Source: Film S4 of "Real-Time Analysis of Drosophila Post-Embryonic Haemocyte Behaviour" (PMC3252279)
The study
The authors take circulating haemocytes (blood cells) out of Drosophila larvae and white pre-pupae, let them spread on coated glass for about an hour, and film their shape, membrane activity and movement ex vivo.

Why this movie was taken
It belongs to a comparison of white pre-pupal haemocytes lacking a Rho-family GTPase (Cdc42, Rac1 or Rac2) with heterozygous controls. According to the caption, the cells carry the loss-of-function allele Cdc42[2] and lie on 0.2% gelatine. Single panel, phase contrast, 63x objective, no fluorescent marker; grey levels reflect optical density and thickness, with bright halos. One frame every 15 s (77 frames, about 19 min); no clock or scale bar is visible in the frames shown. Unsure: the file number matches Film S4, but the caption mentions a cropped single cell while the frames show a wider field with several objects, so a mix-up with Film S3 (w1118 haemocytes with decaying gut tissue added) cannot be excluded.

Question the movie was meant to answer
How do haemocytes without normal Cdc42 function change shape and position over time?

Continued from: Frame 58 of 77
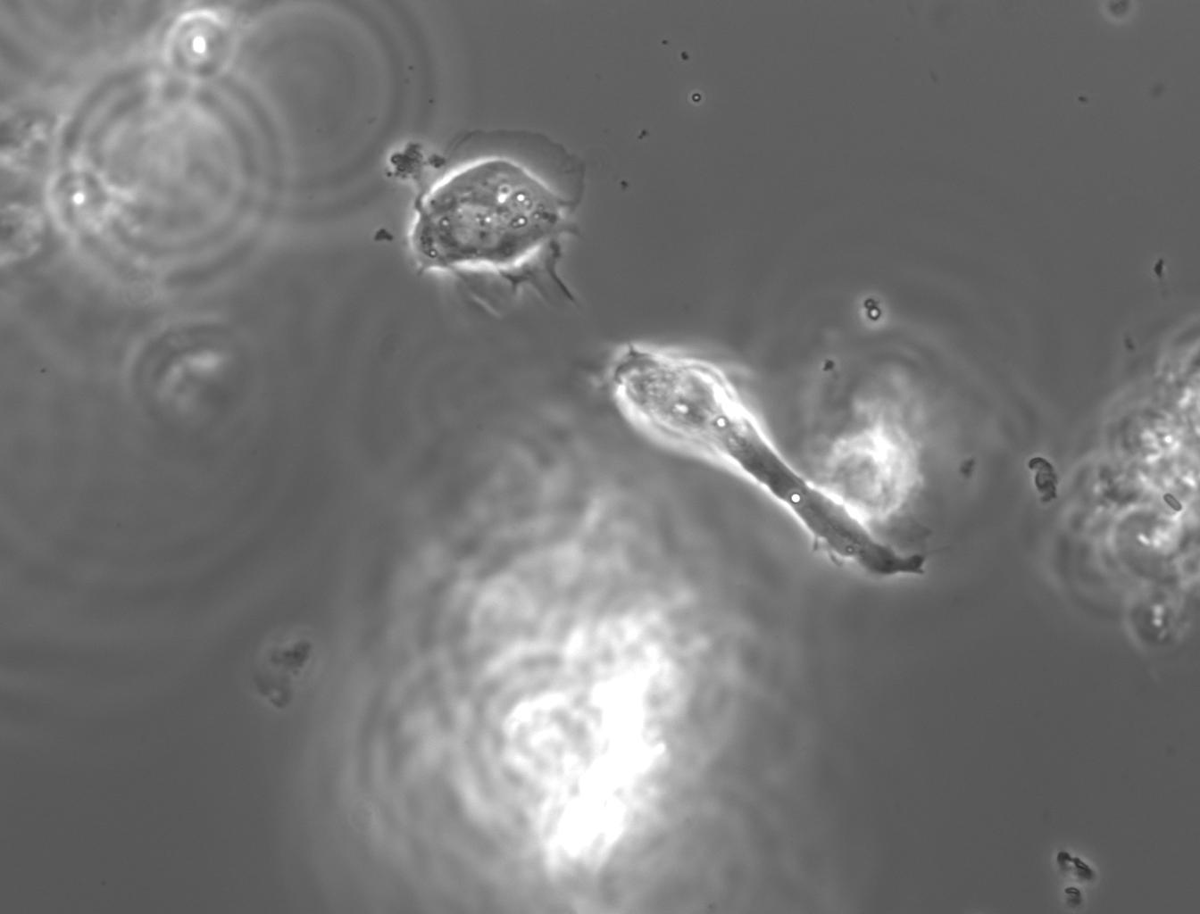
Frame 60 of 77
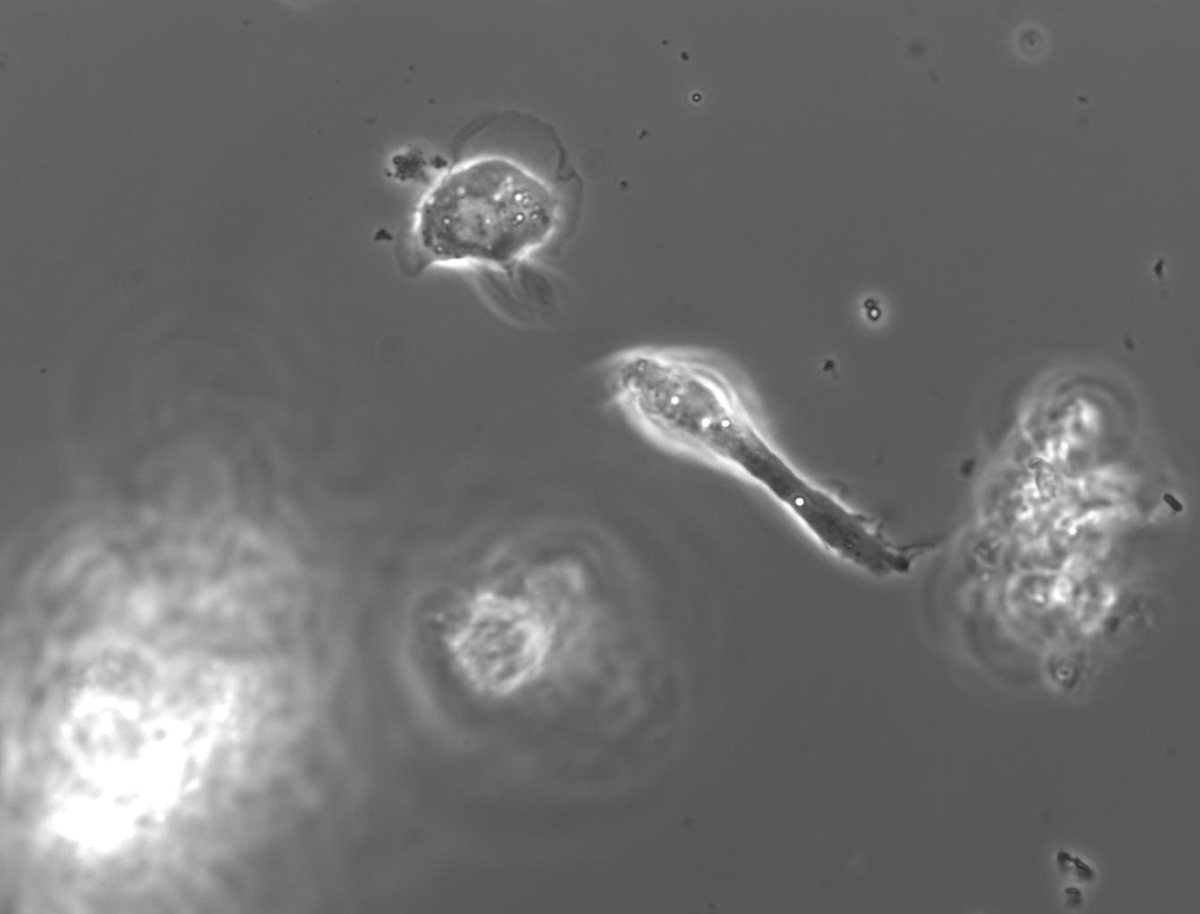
The elongated haemocyte loses the sheet on its far flank. As a mass drifts clear of the stalk, the scalloped lamella is still spread, confirming it had been hidden. Within the next 15 s it collapses into dark, ruffled folds, probably because its adhesions give way. The tip draws back slightly, while a few long, fine spikes remain or extend beyond it, either filopodia or retraction fibres. The neck and stalk vesicles creep toward this end again, but the body does not follow. The tall end is now smooth and blurred, suggesting a rounded, poorly attached surface.

The neighbour genuinely extends its sheet on the side away from the elongated cell, beyond mere unveiling, although a fold notches one flank. A second small lamella opens at another corner. Facing the gap, its strands give way to a soft-edged flap, probably a ruffle lifted off the glass. The body holds its place, so protrusion is again divided.

The refractile mass nears the far spikes, but the other masses drift the same way, so flow explains its approach; contact is unproven.

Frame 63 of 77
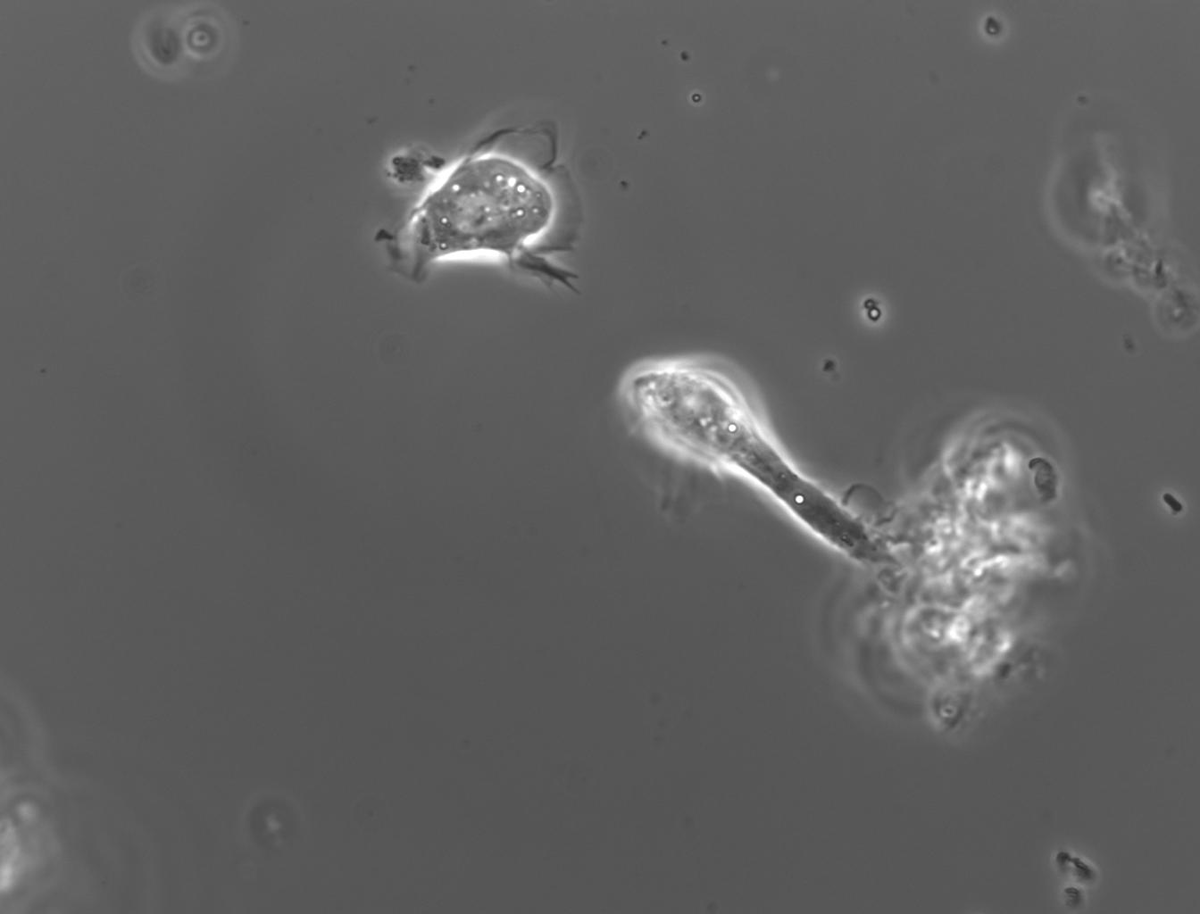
The neighbour loses much of the sheet it had been extending away from the elongated haemocyte. The sheet holds for about 15 s, then buckles into angular dark folds and strands, leaving one flank lamella. A smaller corner lamella also creases, and the soft flap facing the gap folds down and splits into stiff spikes. Poor adhesion probably lets tension gather membrane around actin bundles; the body stays put, so this is another failed protrusion rather than a new front.

The elongated cell pulls both ends in slightly. Its tall end rounds after briefly showing short strands, while faint flaps appear below its flank. The neck vesicle creeps toward the far tip, but the stalk vesicle hardly moves. Near that tip, a thin, rounded flap opens within about 15 s and persists, probably a renewed lamella, though a bleb is possible.

The refractile mass now overlaps the tip. It arrives with the general drift, more slowly than the other masses, perhaps because it is nearer the glass; attachment or engulfment is unproven.

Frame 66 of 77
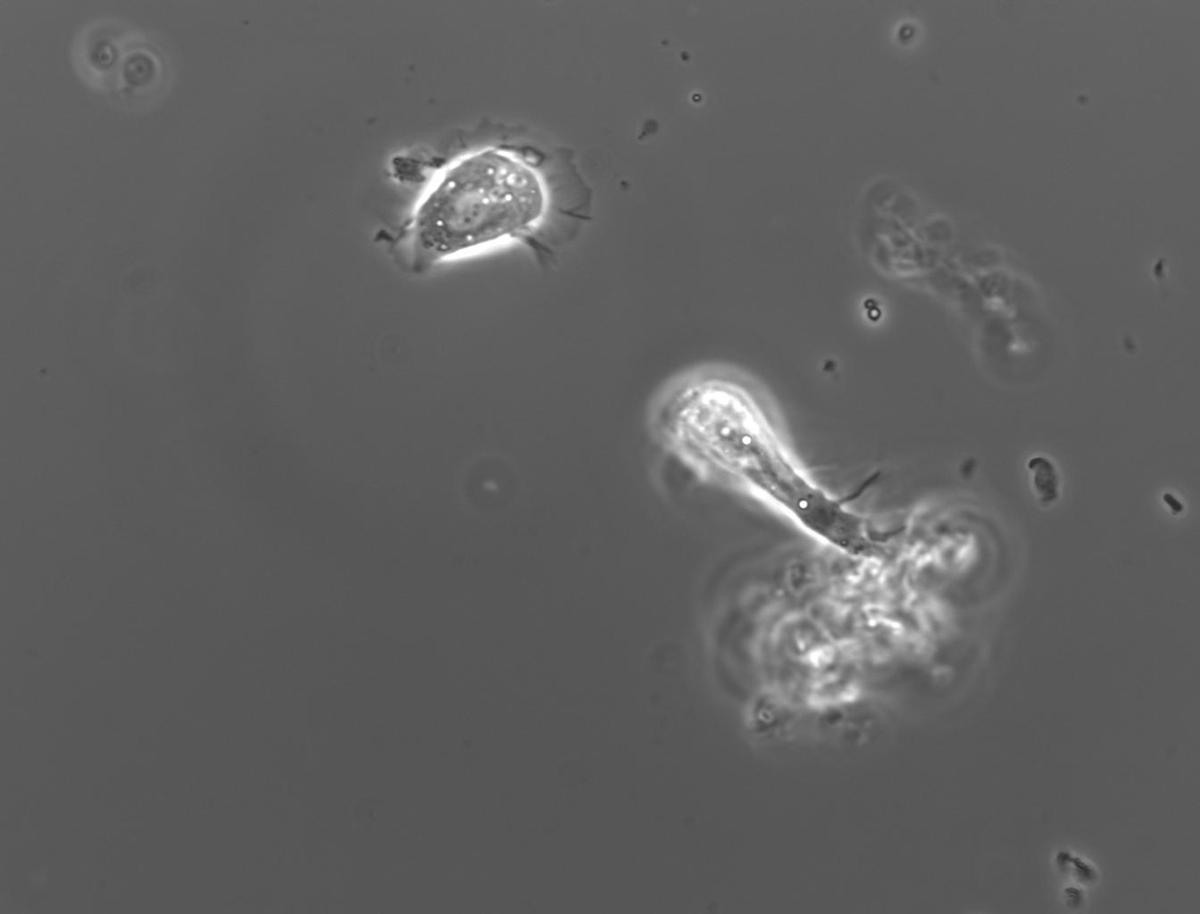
The elongated haemocyte shortens as its tall end draws toward the anchored far end. The rounded margin and neck vesicle move that way over 45 s, while the stalk vesicle shifts less. The far tip also pulls back slightly, so this fits cortical contraction better than migration. Near the tip, the rounded flap flattens into an arc, then folds into a stiff spike that thickens and swings outward. This favours a collapsing actin-supported lamella over the bleb I considered.

The refractile mass now appears to pivot about the far tip: its nearer part lags while its outer part swings around with the general flow. The tip may be holding it, as a phagocyte would before engulfment, but the free masses also tumble, so adhesion remains unproven.

The neighbour re-extends where it had just failed. Its dark folds give way to a scalloped lamella away from the elongated cell, and the flank sheet widens, mainly in the last 30 s. Spikes facing the gap shrink, but its body stays put.

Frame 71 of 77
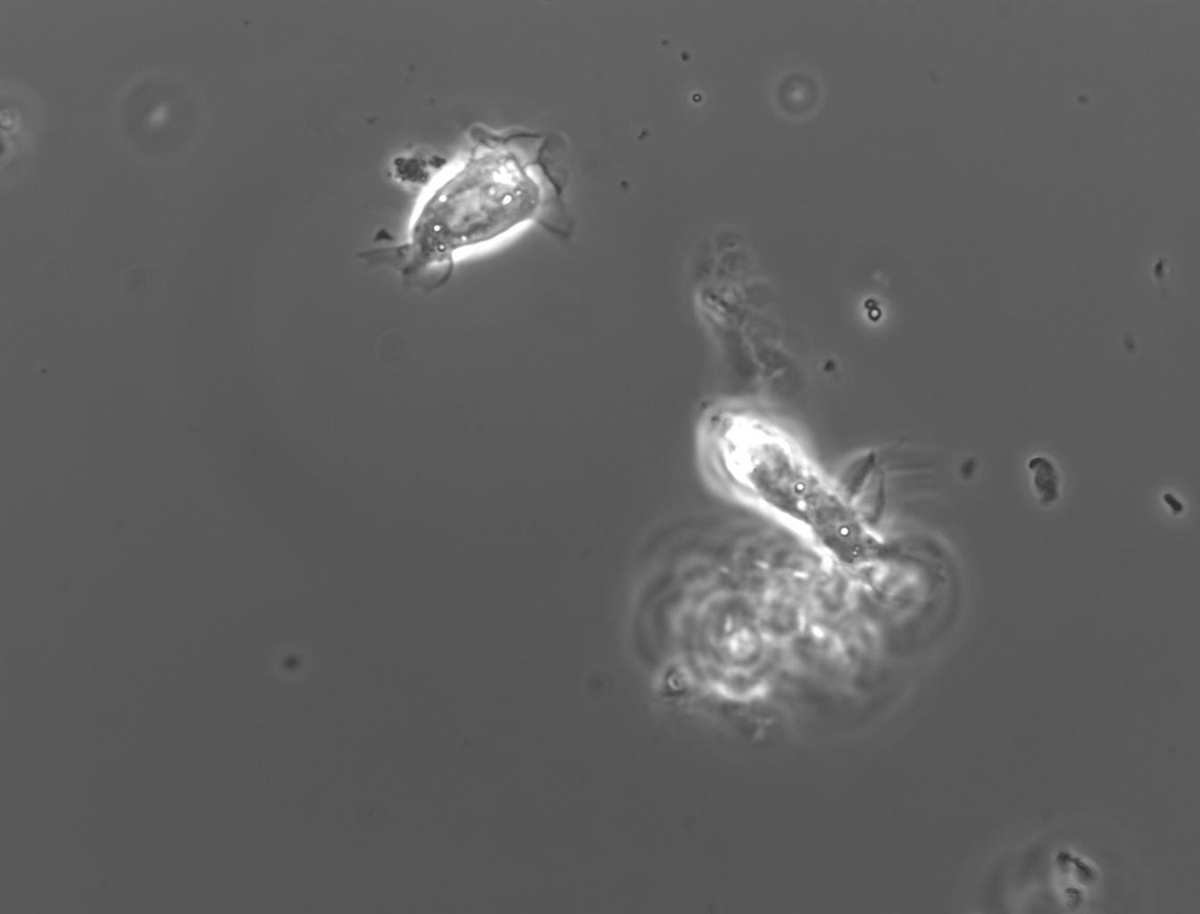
The elongated haemocyte now draws most of its body toward the anchored far end. Over 75 s the tall end keeps pulling in, and the stalk vesicle, which had only crept toward the tip over the preceding minutes, is swept along by about a tenth of the cell's original length; the stalk thickens while the tip barely shifts. Actomyosin contraction is probably driving this, because the body moves against the drift of the free masses. This is real displacement of the cell's contents, but without an advancing tip it is rear retraction, not a full migration step. Beside the tip, the stiff spike is joined by a second and a folded sheet, with fine strands beyond, either filopodia or retraction fibres. The tall end makes only a short, fading spike, so protrusion now favours the far end.

The refractile mass almost stops beside the tip for the last 45 s while a wispy fragment keeps drifting, strengthening the case for tethering, to the cell or the glass. No engulfment is visible.

The neighbour's re-extended lamella first widens, ribbed and scalloped, then buckles into dark folds again, while a small fan and a process open at the opposite corner.

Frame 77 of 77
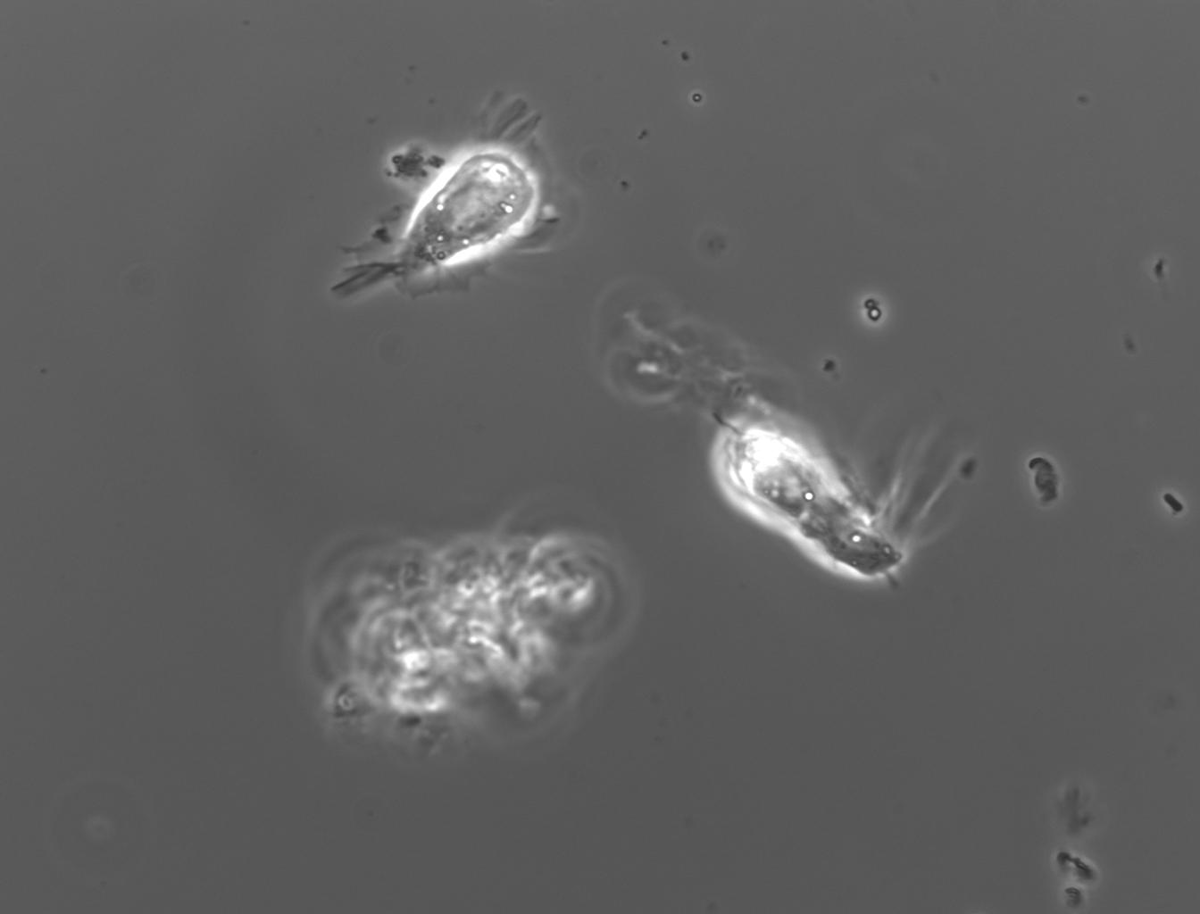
The elongated haemocyte makes a brief step toward its far end, then loses the protrusion that led it. Within about 45 s its flank spikes give way to a streaked fan beyond the tip, which collapses in the next 30 s. The dark tip, both vesicles and the tall end still finish slightly farther that way, so a little translocation accompanies rear retraction. Long, fine strands then fan out from the flank, either new protrusions or retraction fibres.

The refractile mass lags at first, then drifts clear, so any tether was temporary and engulfment did not follow. A wispy fragment now swings with its inner end beside the tall end, where a short spike points toward it; it may be caught there.

The neighbour withdraws its folded lamella and rounds that end, while the opposite pole draws into a forked process; fine spikes then reappear at both. By the end, both cells protrude readily but sustain little advance. This fits poor polarity or weak adhesion, but it is not specific: w1118 cells in the companion films also fold their sheets quickly, and wild-type pre-pupal haemocytes on such substrates are reported to wander close to one spot [PMC3863427].

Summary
These haemocytes, probably plasmatocytes, most likely move as migrating cells generally do: actin pushes out sheets and spikes, adhesions hold them, and myosin pulls the body. Here protrusion was vigorous but rarely held. The elongated cell began with protrusions at both ends (0 min), reached its neighbour at about 3 min and drew it into a teardrop. Its contents moved toward the contact for about 8 min, the neck vesicle by about a third of the cell's length, while its sheets there collapsed (5-7.5 min) and its body piled up against the neighbour. It then separated (8-9.5 min), leaving a thread that broke by about 10.75 min, when a third, sideways process also peeled away. From separation onward the tall end drew back toward the anchored far tip, slowly until about 15 min and then several times faster, so the cell finished about half its starting length, with its tip near where it began. Meanwhile lamellae opened and folded at both ends within 15-60 s. The neighbour ended close to where it started, spreading toward the gap (11.5-13.5 min), then away from it (14.25 min), before ending teardrop-shaped. Floating masses drifted past both cells.

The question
Partly. Film S3 is a visibly different recording, so these are very probably the Cdc42[2] cells of the caption. They kept making lamellae and spikes, often at several sites (frames 1, 11, 53, 58), and most collapsed quickly (31, 48, 54-56, 63). So normal Cdc42 is probably not needed to protrude or contract. The elongated cell went toward its neighbour and back, ending mostly shortened rather than moved. Quick folding is not specific to the mutant, since w1118 cells in Films S1 and S2 also buckle ribbed sheets within a few frames, and wild-type pre-pupal cells are reported to migrate only within a confined area [PMC3863427]. What stands out is the long, two-ended shape, which suggests a fault in choosing a front or releasing a rear. But only one of the two cells here shows it, and the control films show few cells and no drifting tissue fragments beside them.

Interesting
1. The neighbour's sheet showed radial ribs (frames 50-54), then vanished between them in 15 s, leaving strands (56). Weak adhesion between stiff actin bundles could explain this, and the control cells do the same, so it is probably normal for haemocytes on gelatine. The collapse is clear, the cause a guess. Film labelled actin and integrin or talin, with interference reflection, on stickier and weaker coatings.

2. The elongated cell shortened around one fixed tip, fastest from about frame 60, just as a refractile tissue-like mass reached that tip. The far end may hold the most durable adhesions while myosin contracts the rest, or contact with the mass may have set the direction, as the caption of Film S3 describes for wild-type cells meeting dead tissue. I am confident of the shortening, less of myosin, and least of the mass. Image tagged myosin II and adhesions, add a Rho kinase inhibitor, and offer tissue fragments to either end.

3. Contact was followed by mutual deformation, collapse and separation (12-43), but both cells later extended toward the gap (53). Embryonic haemocytes repel each other through a transient adhesion and release of tension [PMC4398973]; here the sheets began to collapse on a similar time scale, but not in both cells together. This could be contact repulsion or simple mechanical failure; confidence is low because the masses interfere. Compare many collisions with free cells in still, debris-free medium, in Cdc42[2] and control cells.

